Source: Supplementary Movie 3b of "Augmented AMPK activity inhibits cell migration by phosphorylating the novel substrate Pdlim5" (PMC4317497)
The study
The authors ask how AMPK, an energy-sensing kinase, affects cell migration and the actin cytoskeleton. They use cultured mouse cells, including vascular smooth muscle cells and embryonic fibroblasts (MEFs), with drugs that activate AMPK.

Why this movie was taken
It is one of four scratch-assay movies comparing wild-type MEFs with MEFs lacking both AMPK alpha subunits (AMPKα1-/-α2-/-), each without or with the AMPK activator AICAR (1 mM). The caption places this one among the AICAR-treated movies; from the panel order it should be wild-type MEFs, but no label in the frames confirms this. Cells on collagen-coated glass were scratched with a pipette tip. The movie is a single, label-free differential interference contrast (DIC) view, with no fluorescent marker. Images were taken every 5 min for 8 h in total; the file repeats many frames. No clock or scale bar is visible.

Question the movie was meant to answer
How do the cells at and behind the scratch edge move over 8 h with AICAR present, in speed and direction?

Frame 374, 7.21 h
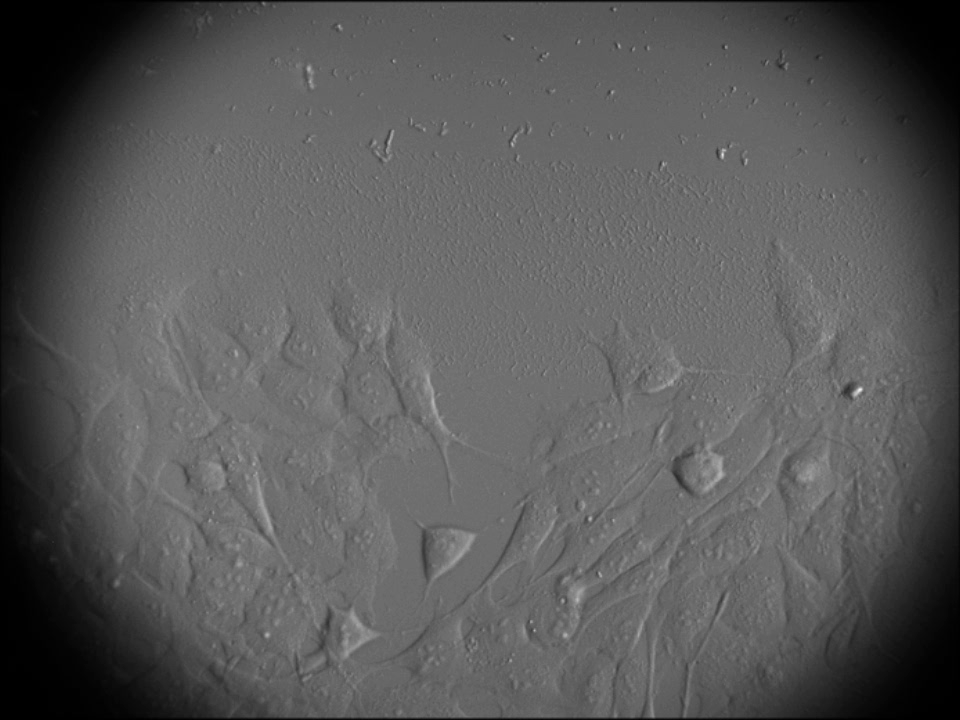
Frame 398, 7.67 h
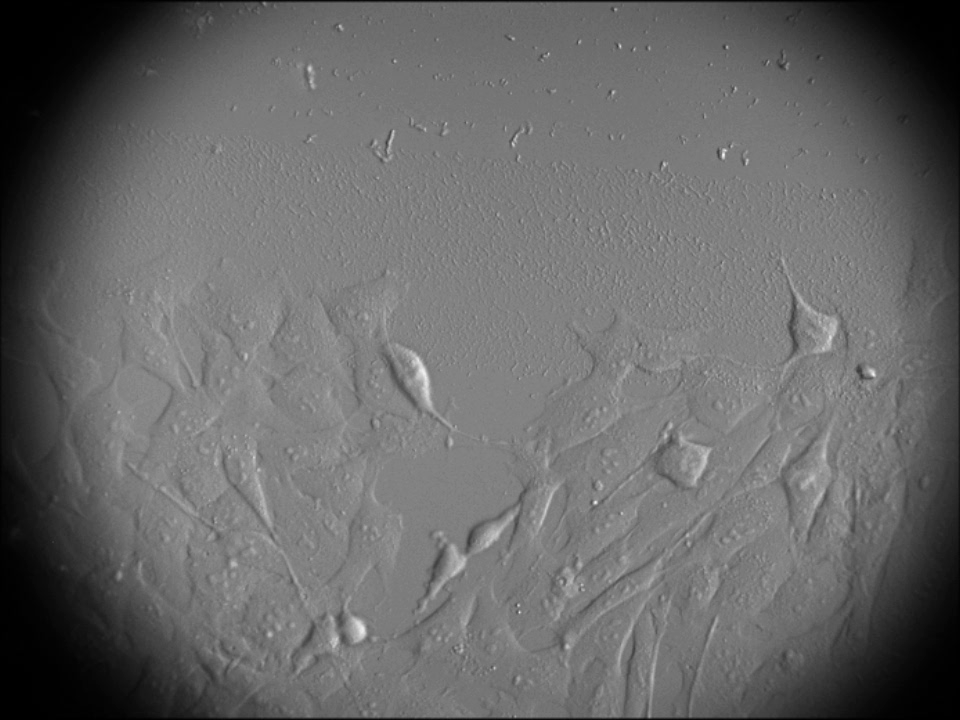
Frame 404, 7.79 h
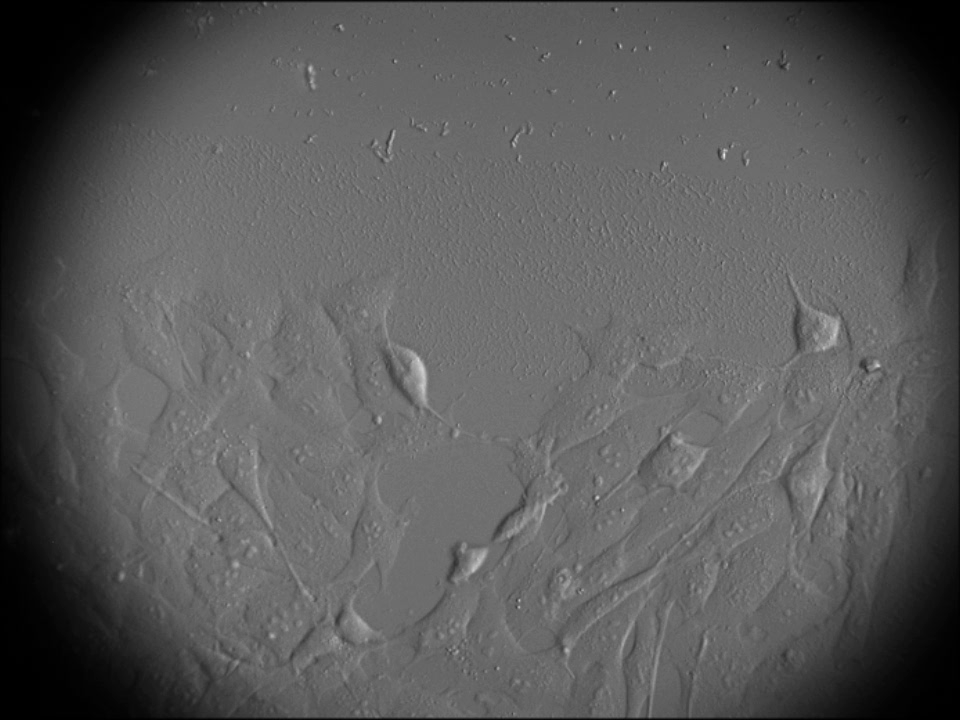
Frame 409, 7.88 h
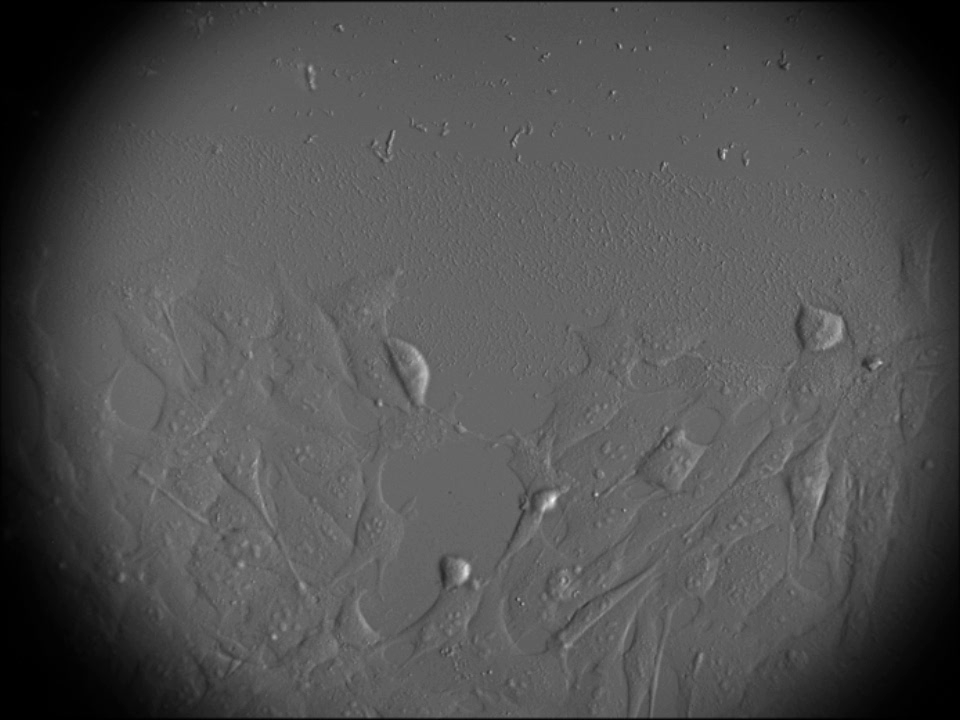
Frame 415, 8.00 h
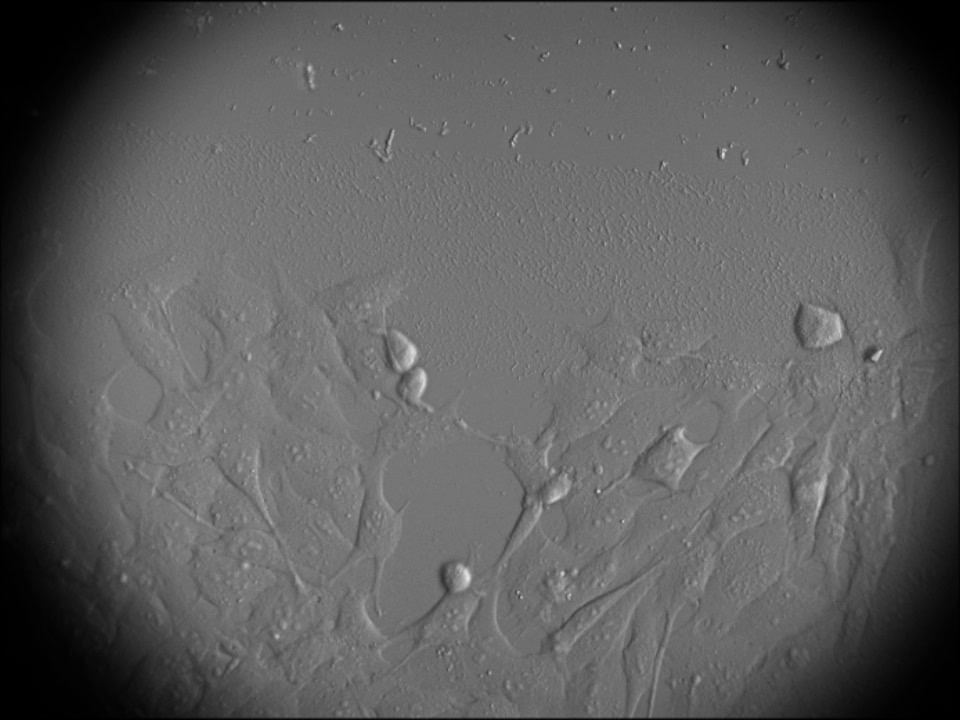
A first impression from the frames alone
A thin, beaded thread spans the gap mouth and seems to tether a dividing cell to the opposite flank. Seen: as the follower compacts (about 7.5-7.9 h), a thin process runs from its rear across bare glass. At 7.88-8.00 h a faint line with small dots still lies between the follower's daughters and the raised knob on the right rim. The notes treat the follower's tail as lost and the knob's tail as a separate rim structure, and do not consider one shared link. Established: retracting cells can leave fibres, membrane tethers or migrasome-like swellings. Inference: the arc that tore near 6 h may be replaced by a thread that stays attached through cytokinesis and still couples the flanks. Continuity is uncertain at this resolution.

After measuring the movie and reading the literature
Dividing cell trails a leftover thread across gap
A thin strand left over from an older contact joins a rounding cell to the far side of a gap and fades at the cell's end until it cannot be traced in the one image where the cell divides, so a lasting tether is not shown.

What cannot be shown comes first. Whether the strand carries force, and whether its loss would make either flank recoil, cannot be tested at five-minute sampling without a marker. Whether it lasts through division rests on one image, and the test there would miss a link half as strong as five minutes earlier.

The strand itself is real: one strand on one cell, visible in 6 of 6 acquisitions. Its ridge signal exceeds all shifted paths in 5 of them and ties with the highest in the sixth. It is not stuck to the glass. Its middle moves about 15 pixels between 374 and 404 with at most half a pixel of vertical drift, and it sweeps up a grain that had been still from 240 to 339 while a second grain stays put.

It looks like what remains of the arc that once joined follower to flank. The arc is clear at 310-316, a hairline at 322, and a line is still measurable at 328 and at every acquisition to 345. Identity across that thinning is inferred.

The beads are mostly mundane. The largest is a side tail rolling up into a bulb and reaching the strand; another dot is probably the grain. Calling the remaining nodules migrasomes would need a marker.

The link between the dividing cell and the bead falls from 51.4 (398) to 28.5, then 11.3 (409, barely above the neighbour's texture), and at 415 is not found (3.8, nulls 3.3-11.4). The near daughter then has a blunt tip of its own. Release is more likely than not, but thinning below detection is possible. Neither supports the tether reading.

Threads on dividing cells occur elsewhere. In the same gap a second cell has one to the right flank before division, and its daughter spreads along that line. Before cytokinesis, one division each in movies 3a and 3c shows a measurable line (2 of 3 movies). At cytokinesis only 3a does (10.2 v at most 4.6, then 4.5 v 2.9), and that line may be a neighbour's edge; 3c fails. The division viewed in 3d shows none clearly. Movies 3a and 3c are untreated by panel order, so an AICAR effect is not supported.

The source paper plots only tracks, speed and directionality. The nearest known work is PMC7614879, on retraction fibres that hold mitotic cells, can sever and guide respreading. What is new is only the setting: one fibroblast strand across a wound gap to another cell. The cause of the fading is untested.

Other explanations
1) Load-bearing tether coupling the flanks through cytokinesis. The tests it needs, recoil after cutting and a response of the far flank, cannot be run at 5-min sampling. For: the strand is roughly straight at 386-398; a faint link at 415 is not excluded. Against: no link found in 1 of 1 cytokinesis images; the bulb shifts about 3 px in x and 4 in y from 409 to 415. The flank margin reading was too noisy to use (x=543, 501, 530, 512, 503, 501). About 10%.
2) Two aligned but unconnected tails. For: the right end is nodular, and the null at 392 matches the strand. Against: images and path are unbroken at 398-404. About 5%.
3) Fibre fixed to the glass. Against: moves 15 px from 374 to 404 and carries a grain. About 1%.
4) Edge of a thin veil from the grainy neighbour. For: a second faint line at 386-404 and the margin reaching the bead by 415. Against: the strand predates it. About 15% as a late contributor, not exclusive.
5) Migrasomes. Against: largest bead is a rolled-up tail, one dot probably debris. About 5% for the other nodules; needs a marker.
6) Nanotube formed as cells part: same geometry, cannot be separated in DIC.
7) Compression or repeated frames: averaging each acquisition's copies keeps the strand.

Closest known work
Nearest: PMC7614879 (opened). Retraction fibres anchor mitotic cells and guide daughter respreading; contractility severs them in Ras-V12 cells. Same: strands kept in mitosis that can break. Differs: epithelial MCF10A, fibres to the substrate. Left as new: one fibroblast case where the strand spans a wound gap to another cell and sweeps up debris.
PMC10165398 (opened): mitotic and Accutase-rounded HeLa cells leave retraction fibres; mitotic tips stay in place, Accutase tips slip. Differs: here a side tail's tip slipped and rolled into a bulb.
PMC7226329 (opened): review; nanotubes can form when cells in contact dislodge. Same geometry; no division in the passages read.
PMC11473597 (opened): review; migrasomes at fibre tips and junctions, retractosomes like beads on broken fibres. Differs: no marker here.
PMC10104879 (opened): mitotic cells strengthen adhesion to neighbours; force spectroscopy, no strands in the passages read.
PMC6627088 (opened): search words gave no relevant passage.
Not opened: PMC7521479, PMC4910015, PMC9950420.

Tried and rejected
Glass-fixed fibre: rejected. Two separate tails: disfavoured. Largest bead as migrasome: rejected by tracking. First ridge path at 328 drifted off the strand; replaced by a corridor search, which finds it. Firm loss at cytokinesis: narrowed after the sensitivity test. Thread at cytokinesis in 3c: withdrawn, since the line beats its nulls before division (4.7 v 3.3) but not during it (3.2 v 3.5; 2.5 v 10.0). Flank response: margin reading too noisy. AICAR-specific effect: not supported, but too few cells to exclude.

